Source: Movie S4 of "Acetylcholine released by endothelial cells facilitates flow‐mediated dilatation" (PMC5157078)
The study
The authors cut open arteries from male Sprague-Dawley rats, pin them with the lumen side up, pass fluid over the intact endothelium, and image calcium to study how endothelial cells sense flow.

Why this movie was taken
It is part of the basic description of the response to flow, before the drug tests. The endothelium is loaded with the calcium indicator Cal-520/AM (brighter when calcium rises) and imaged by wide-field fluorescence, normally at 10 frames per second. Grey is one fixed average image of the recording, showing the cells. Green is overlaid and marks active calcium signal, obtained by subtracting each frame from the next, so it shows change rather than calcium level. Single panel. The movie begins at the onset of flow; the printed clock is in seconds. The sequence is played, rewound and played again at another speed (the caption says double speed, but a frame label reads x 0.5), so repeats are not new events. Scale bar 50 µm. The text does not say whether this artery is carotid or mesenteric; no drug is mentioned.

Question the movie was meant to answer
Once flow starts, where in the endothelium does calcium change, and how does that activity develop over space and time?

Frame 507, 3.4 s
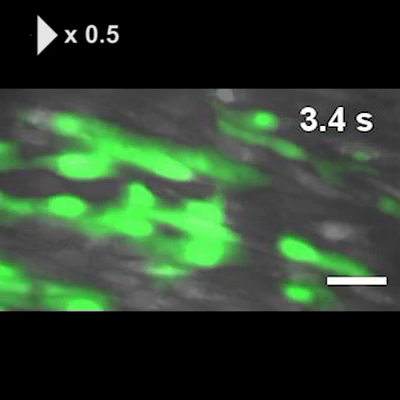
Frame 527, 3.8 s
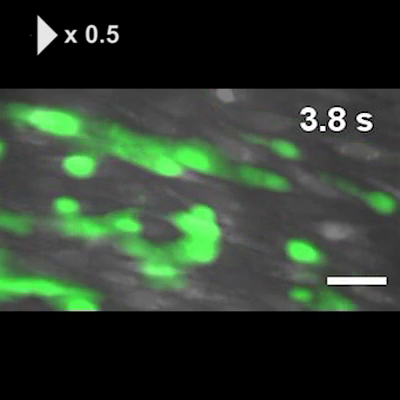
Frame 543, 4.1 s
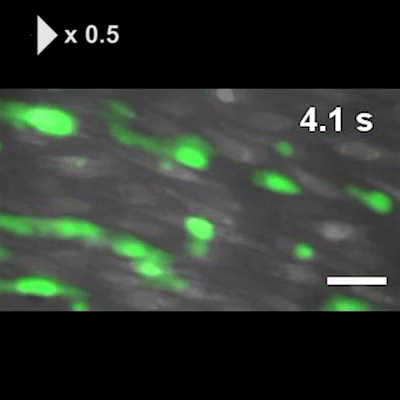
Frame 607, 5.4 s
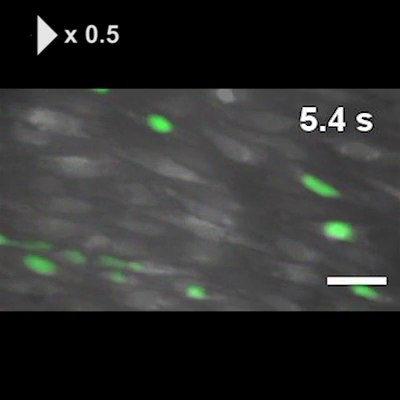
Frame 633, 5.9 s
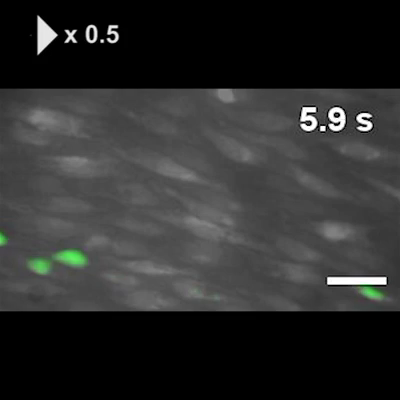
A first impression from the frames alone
The last cells to respond lie between two rows that have already risen. Seen: the ovals active from about 5.2 to 5.9 s lie roughly 25-30 µm below the lower-left row (active until 5.1-5.3 s) and roughly 20-25 µm above lower-edge cells active from about 2.8 to 4.5 s. They therefore had active cells nearby on both sides for a second or more before responding. Inference: being near active cells is not enough for fast recruitment, so these cells have a high threshold, weak coupling or slow IP3 build-up, or need the summed signal. A silent cell lining the gap, rather than direct contact, could also explain the delay.

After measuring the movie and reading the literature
Last cells to respond were already flanked
When flow starts, three cells at one spot in an artery lining raise their calcium about two seconds after a neighbour has; in one other artery, 10 of the 17 cells that lagged at one flow onset lagged again at a second.

The test that would settle the mechanism, flow repeated in this same field with cell borders and raw traces, cannot be run on Movie S4. What follows is timing in three cells at one site.

The endothelium answers flow with calcium waves that start in a few cells and spread. The first reader saw that the last cells to light up at lower left lie between two rows already risen. This is real: two ovals and an edge strip switch on at 5.0-5.4 s, against about 3.9 s for the row above and 2.9 s for the cells below. With neighbours taken within 30 µm, they have the three longest lags of about 30 spots, 1.7-2.3 s; the next is 1.1 s. The claim has limits. With a 40 µm radius another cell waits longest, and one of the three follows its late neighbour by only 0.28 s. The clip stops while they are active, some cells never respond, and other late cells lie elsewhere.

The flanks are unequal. Activity was within 4 µm below by 3.3-3.5 s, but came that close above only at 4.3-4.6 s. From below the cells wait about 1.7 s; from above a slow front may simply be arriving. So an active neighbour was not enough for fast recruitment here, from one side at least. High threshold, weak coupling, slow IP3 build-up and a mere meeting of fronts are not separated, and a slow rise hidden by the overlay remains possible.

Movie S8 shows one carotid field at two flow onsets. Lag behind neighbours repeats (correlation 0.71); 10 cells are late both times, of 17 and 12, where 1.5 is expected by chance. Eight are late and surrounded both times, of 12 and 12. Against this, 9 cells were late only once, and after merging close peaks only 3 of 5 and 5 remain, with 2 surrounded twice, no more than shuffling can give. Repeatability persists without late cells (0.63), so recruitment order in general repeats; a special late class is not shown. Sampling was 1.2 s. Lagging cells occur in all five movies opened, though S1 has only one surrounded case.

Most of this is known. The same group reported low-sensitivity clusters, colliding waves, repeatable wave order and an 8 s neighbour delay after single-cell IP3 release. The source paper plots latency with a tail to 5-6 s over three flow repeats in Fig 2G, shows these cells in Fig 4D and appears to route paths to them in Fig 4E. Left as new are the place of the late cells under flow and a per-cell repeat of lag in one artery.

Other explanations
1. Pure geometry (about 25%): whatever lies where fronts meet fires last, with no special property. For: upper onsets run from 2.9 s at y214 to 4.8 s at y242 and 5.6 s in B, a continuous slow front; B follows A quickly. S8 repeatability does not exclude it, since a repeating wave pattern would do the same. Against: about 1.7 s of activity close below without recruitment.
2. Independent firing (about 12%): each cell has its own latency to flow or released acetylcholine. For: spread of latencies in every movie and the paper's Fig 2G. Against: spatially continuous fronts. No coupling block here.
3. Display threshold hiding a slow rise (about 8%): 1-3.5 units over A at 3.4-4.2 s, possibly chroma bleed; S8 late cells show a roughly 10% shoulder before the peak, blur or slow rise. If true it would meet the first reader's own refuting condition.
4. Silent cell in the gap: gap in the onset map is about 3-7 µm, thin for a cell body, but borders are not visible; not testable.

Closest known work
Nearest: PMC4836367 (Wilson et al 2016, same group; opened). Same: rat carotid endothelium, initiating clusters then neighbours, clustered low-sensitivity cells tied to M3 receptor density, colliding waves, wave progression consistent on repeated activation, about 8 s delay to a neighbour after one cell is uncaged with IP3 and faster, wider spread when more cells are activated together. Different: acetylcholine or caged IP3, not flow; per-cell lag behind neighbours and late cells lying between active ones not found in the passages read. What is left as new: only the position of three late cells between active rows under flow, and per-cell repeat of lag in one flow field.
PMC5157078 (source; opened): Fig 2G latency spread, Fig 4D-E this field.
PMC3531288 (opened, passages): cultured human endothelial chain stimulated at two points.
PMC12243451 (searched inside, no match); PMC9170162 and PMC12621180 (abstract openings only).

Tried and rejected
Onset gradients for wave direction in A, B, L: too weak (R2 0.28-0.43). Cell borders: not visible. Dim A and B in Fig 4B as weak response: window unknown. Low amplitude as cause of lateness: not supported in S8. Other radius in S4: late cells no longer hold the top three places. Other onset criteria in S8: lag rho 0.70-0.75, but 5, 10 and 13 late in both at 20, 50 and 80%. Merged peaks in S8: 3 late in both of 5 and 5. Acetylcholine sensitivity of late cells in S3: not done.

